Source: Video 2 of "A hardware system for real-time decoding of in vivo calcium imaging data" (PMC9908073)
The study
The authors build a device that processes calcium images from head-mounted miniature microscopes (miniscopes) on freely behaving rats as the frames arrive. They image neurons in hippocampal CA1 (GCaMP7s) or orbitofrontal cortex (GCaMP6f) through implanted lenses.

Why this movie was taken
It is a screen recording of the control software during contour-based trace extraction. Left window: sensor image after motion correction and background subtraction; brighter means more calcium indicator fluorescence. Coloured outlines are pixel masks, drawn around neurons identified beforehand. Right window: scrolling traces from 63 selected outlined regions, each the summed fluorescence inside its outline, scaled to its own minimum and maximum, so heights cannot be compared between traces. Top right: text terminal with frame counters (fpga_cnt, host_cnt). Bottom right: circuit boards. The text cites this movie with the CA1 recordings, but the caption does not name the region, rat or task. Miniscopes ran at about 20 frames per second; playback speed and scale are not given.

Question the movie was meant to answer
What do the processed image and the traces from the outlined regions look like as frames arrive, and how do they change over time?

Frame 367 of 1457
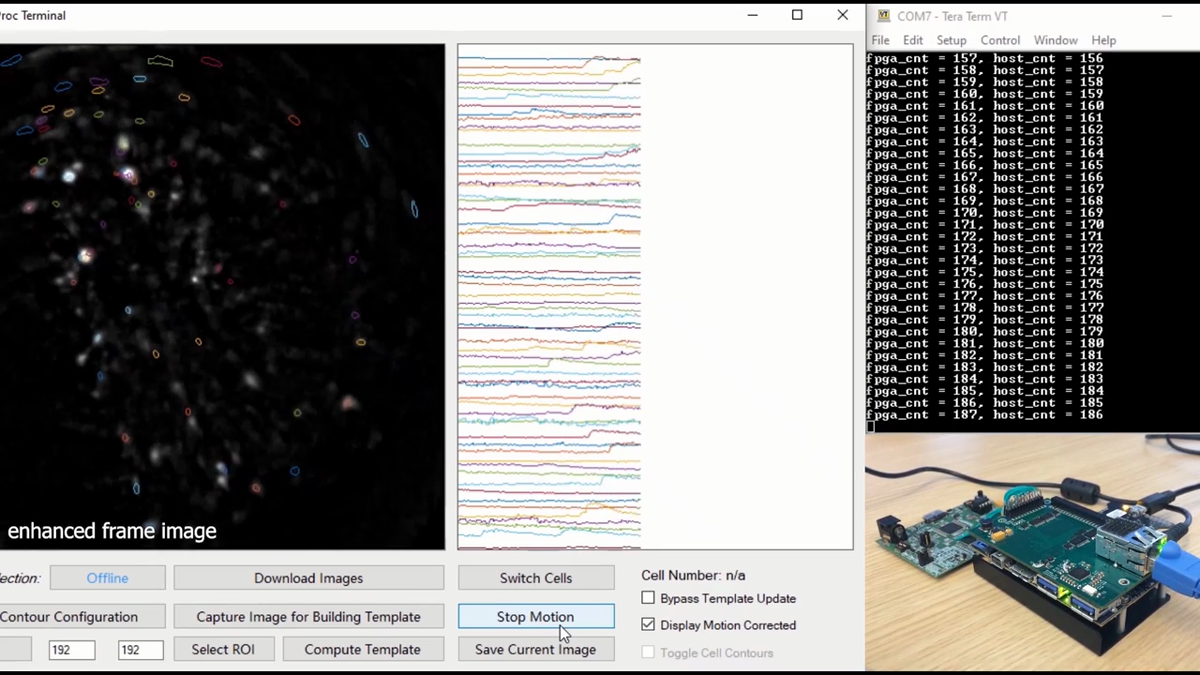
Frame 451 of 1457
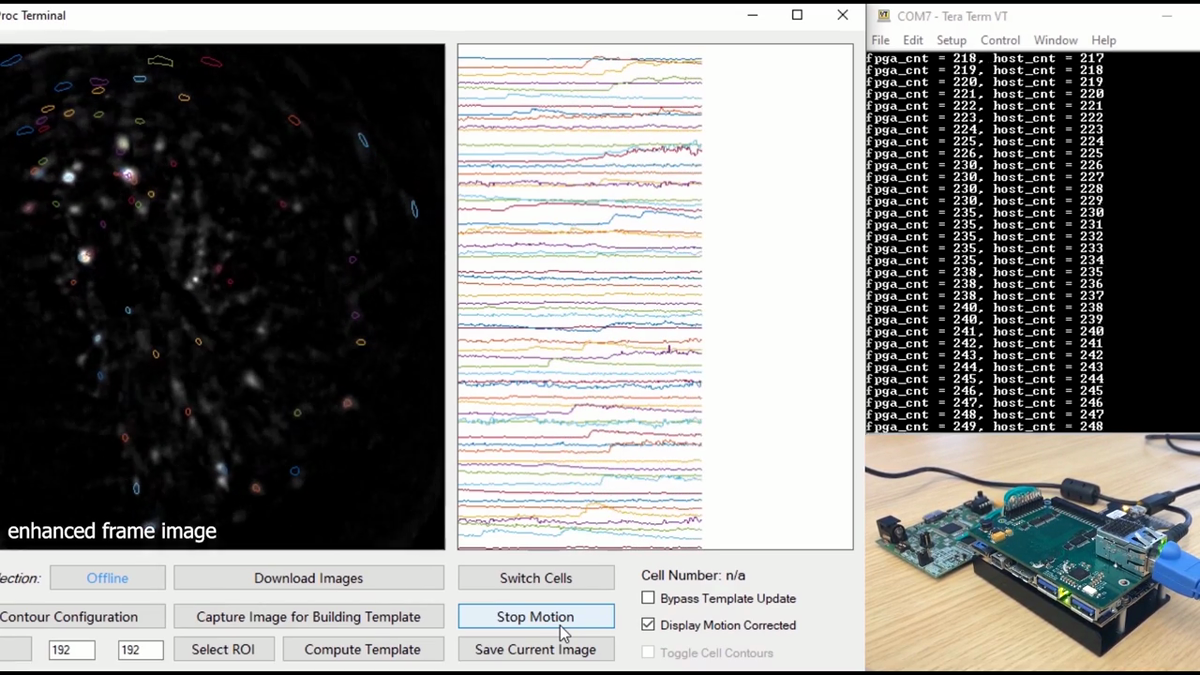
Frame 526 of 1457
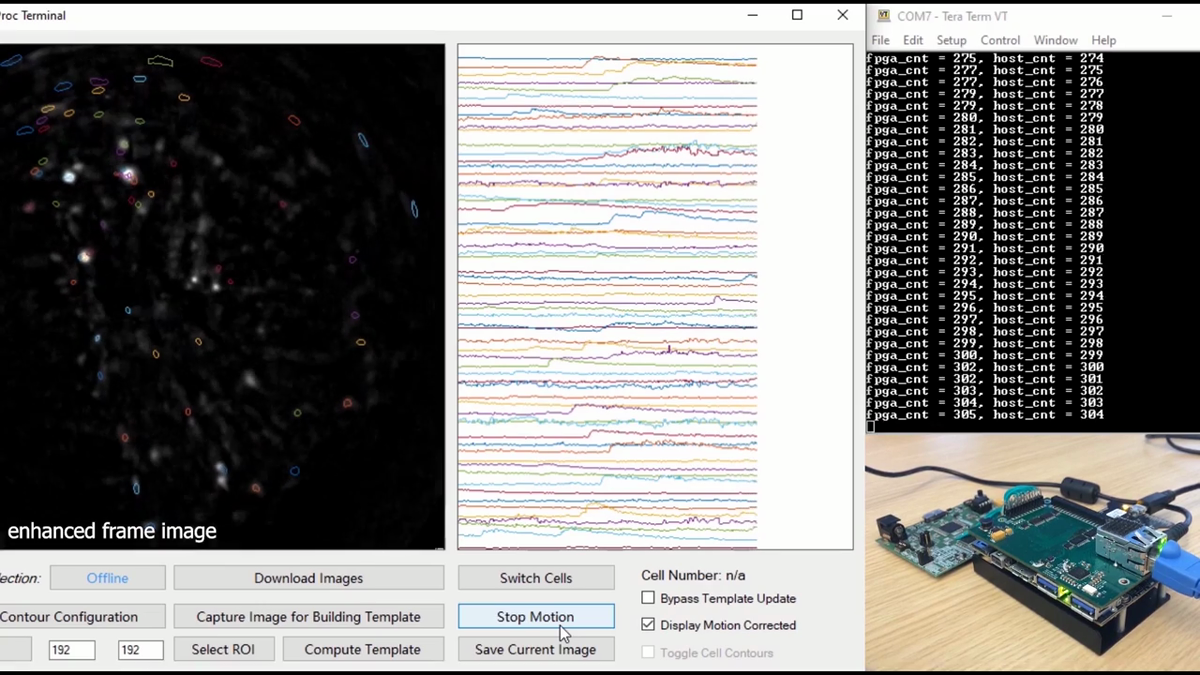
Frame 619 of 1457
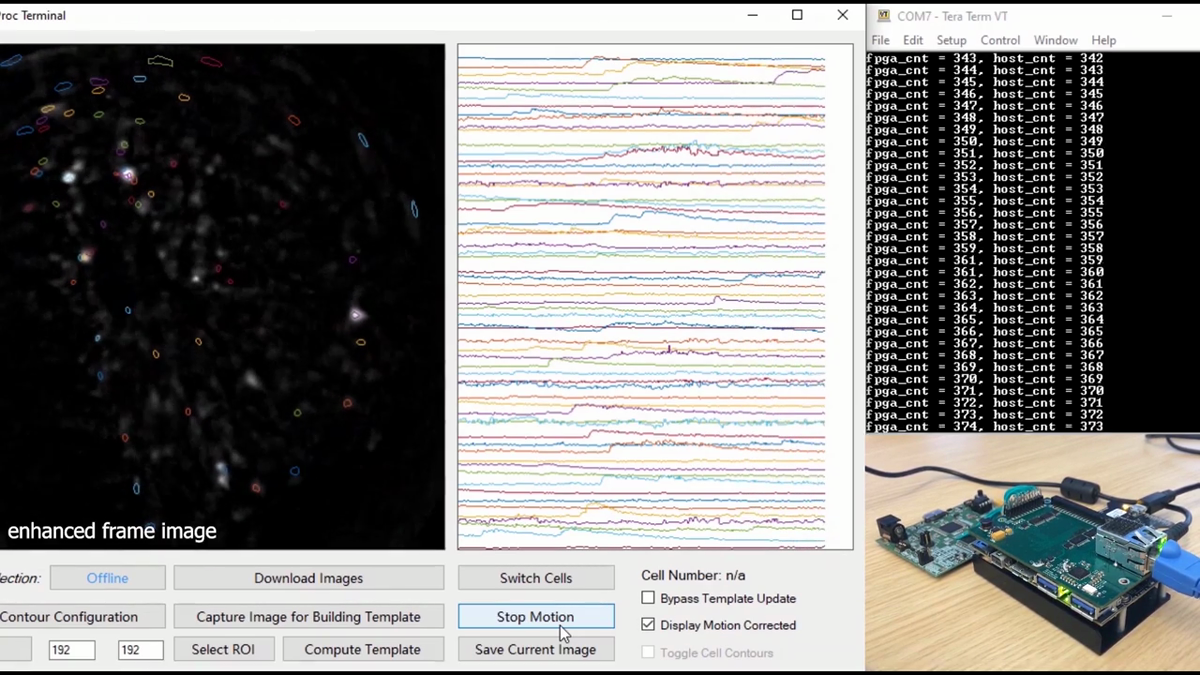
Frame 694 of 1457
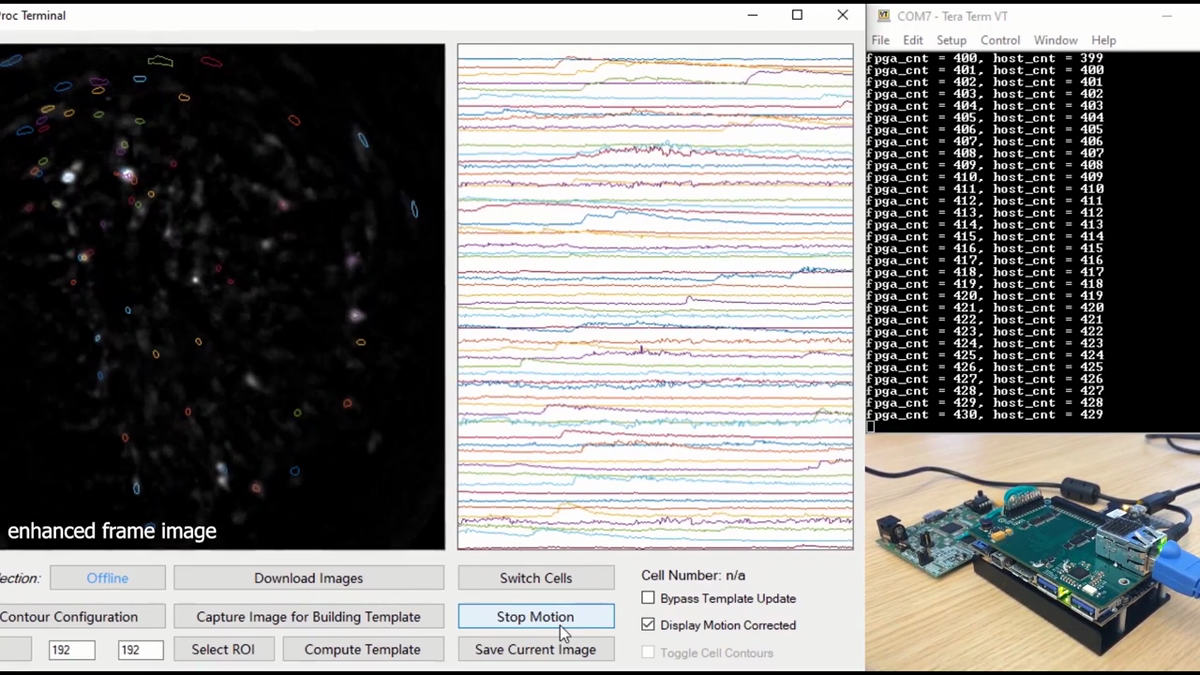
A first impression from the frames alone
Three near-synchronous waves re-use part of one group of cells about 20 and 17 seconds apart. Many traces turn up together near counts 150-187, 535-557 and 877-890, while most events between waves are staggered. Membership overlaps but is not identical: the cell below the bright pair is in all three, and two strong lower traces are in the first and third only. The background does not mention this. A repeated behaviour, such as laps, reward or run onset, could drive an overlapping assembly. The region, task and position are not given, so this is a guess, and neuropil or focus changes contribute to some degree.

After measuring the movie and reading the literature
Repeated cell waves fit laps of a track
Three bursts of brain-cell activity share members more than chance, but they are crowded parts of a longer ordered sequence that repeats about every 15-18 seconds, as expected (though not shown here) if a rat is running laps and the cells mark its place.

What cannot be tested comes first: Video 2 shows no position, speed or reward, so any link to laps is inference, and its activity matches Video 3 at no offset.

The first reader saw three bursts in which many cells brightened together with overlapping members. They are there. Among 308 separated bright spots, each corrected for its surroundings, onsets crowd near counts 122-152, 538 and 880, above shuffled cells at four thresholds, although the second burst passes narrowly and other peaks sometimes rival them. Twenty-two of the 308 take part in all three, and every pair shares about twice to three times the chance number. The cell below the bright pair joins each; the two strong lower traces join laps one and three, but in lap one rise before the stated window.

These are not synchronous flashes. Cells come on in a repeatable order, strongly between bursts two and three (rank correlation 0.88, 45 cells) and weakly with burst one (0.44-0.46). Nor are the bursts alone in recurring. The population activity from counts 30-430 is repeated, at changing speed, at 484-830. Choosing the alignment on half the cells and scoring the other half gives a correlation of 0.19, where shuffles reach 0.03; the next repeat gives 0.42 against 0.09. An earlier shuffle test failed because its windows overlapped in time; the corrected one replaces it. Repeats take about 400 and 332 counts, or 17.5 and 14.6 s at the paper's CA1 frame rate.

A repeating, speed-varying sequence is what place cells give when a rat runs laps. In Video 3, where position is plotted, five of six arrivals at a track end fall within about 10 counts of an onset peak; the sixth does not, and one peak falls elsewhere. By analogy the Video 2 bursts are probably arrivals at one end. Against this, Video 3 bursts at both ends, while the matching other-direction peaks in Video 2 are not significant.

Image motion is a poor explanation: residual shift at the bursts is ordinary, surrounding rings barely change and risers number 70-80 against 21-33 at control times, though many spots also dim, the image departs somewhat from its average, and motion speed correlates weakly with onset rate.

The paper describes activity propagating with laps in Video 3 and plots place tuning and track-end stops, but neither the text passages nor the figures I opened treat these bursts. Crowding of place fields near reward is known in rats and mice. The finding is ordinary; lap-to-lap membership changes cannot be judged from two and a half cycles.

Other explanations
1. Motion or focus artefact (about 5%). FOR: rats brake hard at track ends; whole-image brightness rises at the waves, and the image's similarity to the mean image dips there, most at wave 1; 65-85 spots fall at each wave, against 38-76 at control times; onset rate correlates weakly with residual motion speed, r 0.15-0.19. AGAINST: residual shift stays below about 1 px, and its size is 0.48, 0.36, 0.38 at the waves against 0.41 overall, with r 0.01-0.03 to onset rate; risers number 70-80 against 21-33 at controls; ring brightness barely changes (4.22/4.22, 3.89/3.98, 3.63/3.71); the 45 cells shared by waves 2 and 3 rise quickly and half-decay 56-84 counts after peak. No motion regression of each trace was done.
2. Neuropil or duplicate masks (about 3%): survives ring subtraction and 12 px spacing. AGAINST this dismissal: shared members of waves 2 and 3 are slightly closer together than chance, not significantly (177 against 194 px, p=0.056).
3. Synchronous reward or ripple assembly (about 10%): repeatable order and a recurring full cycle argue against it as the whole account; activity just after arrival could include it. Not testable without position or field potential.
4. Another repeated behaviour, or run onset/speed (about 10%): in Video 3 the peaks follow run ends, not starts; overall dwell and movement rates are similar (83 and 88). Untested in Video 2.
5. Chance or looped frames (<2%): shuffles reject chance; cycles differ in speed and membership.

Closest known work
PMC9908073 (opened, source): same preparation; lap-repeating sequences in Video 3 and Fig 3D. Left over: it does not describe the Video 2 waves or crowding of onsets at arrival.
PMC9636178 (opened passages; nearest outside paper): mouse CA1 imaging; place fields accumulate near the learned reward site and the excess vanishes when reward expectation falls. Same: crowding at the rewarded end. Differs: virtual track in mice with position and reward measured.
PMC5609775 (opened passages): rat CA1 place fields cluster towards reward on a continuous T-maze.
PMC12229899 (abstract only): reward-relative CA1 sequences in mice.
PMC10121160 (abstract only): same MiniLFOV scope in rat CA1.
Nothing is left as a new principle; only this unlabelled example.

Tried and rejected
A check's first shuffle test of the ridge came out against me (observed 0.216, shuffles mean 0.48). Its two time windows overlapped at counts 476-480, so shuffled paths could end on self-matches with r near 1; I judged it invalid and reran it with windows 54 counts apart, fixed path ends and held-out cells. The path mean in a check was optimised on the same cells and is superseded.
Transferring Video 3 position: no match.
Trace digitisation jumped; the stricter version keeps colour swaps and stitch steps near 400 and 700, so it is support only.
Outline segmentation gave 28 fragments, so the authors' masks were not measured.
A profile script failed and was replaced.
Events come from a fixed-decay approximation. Wave windows were hand-set after seeing the data; thresholds were varied in a check.

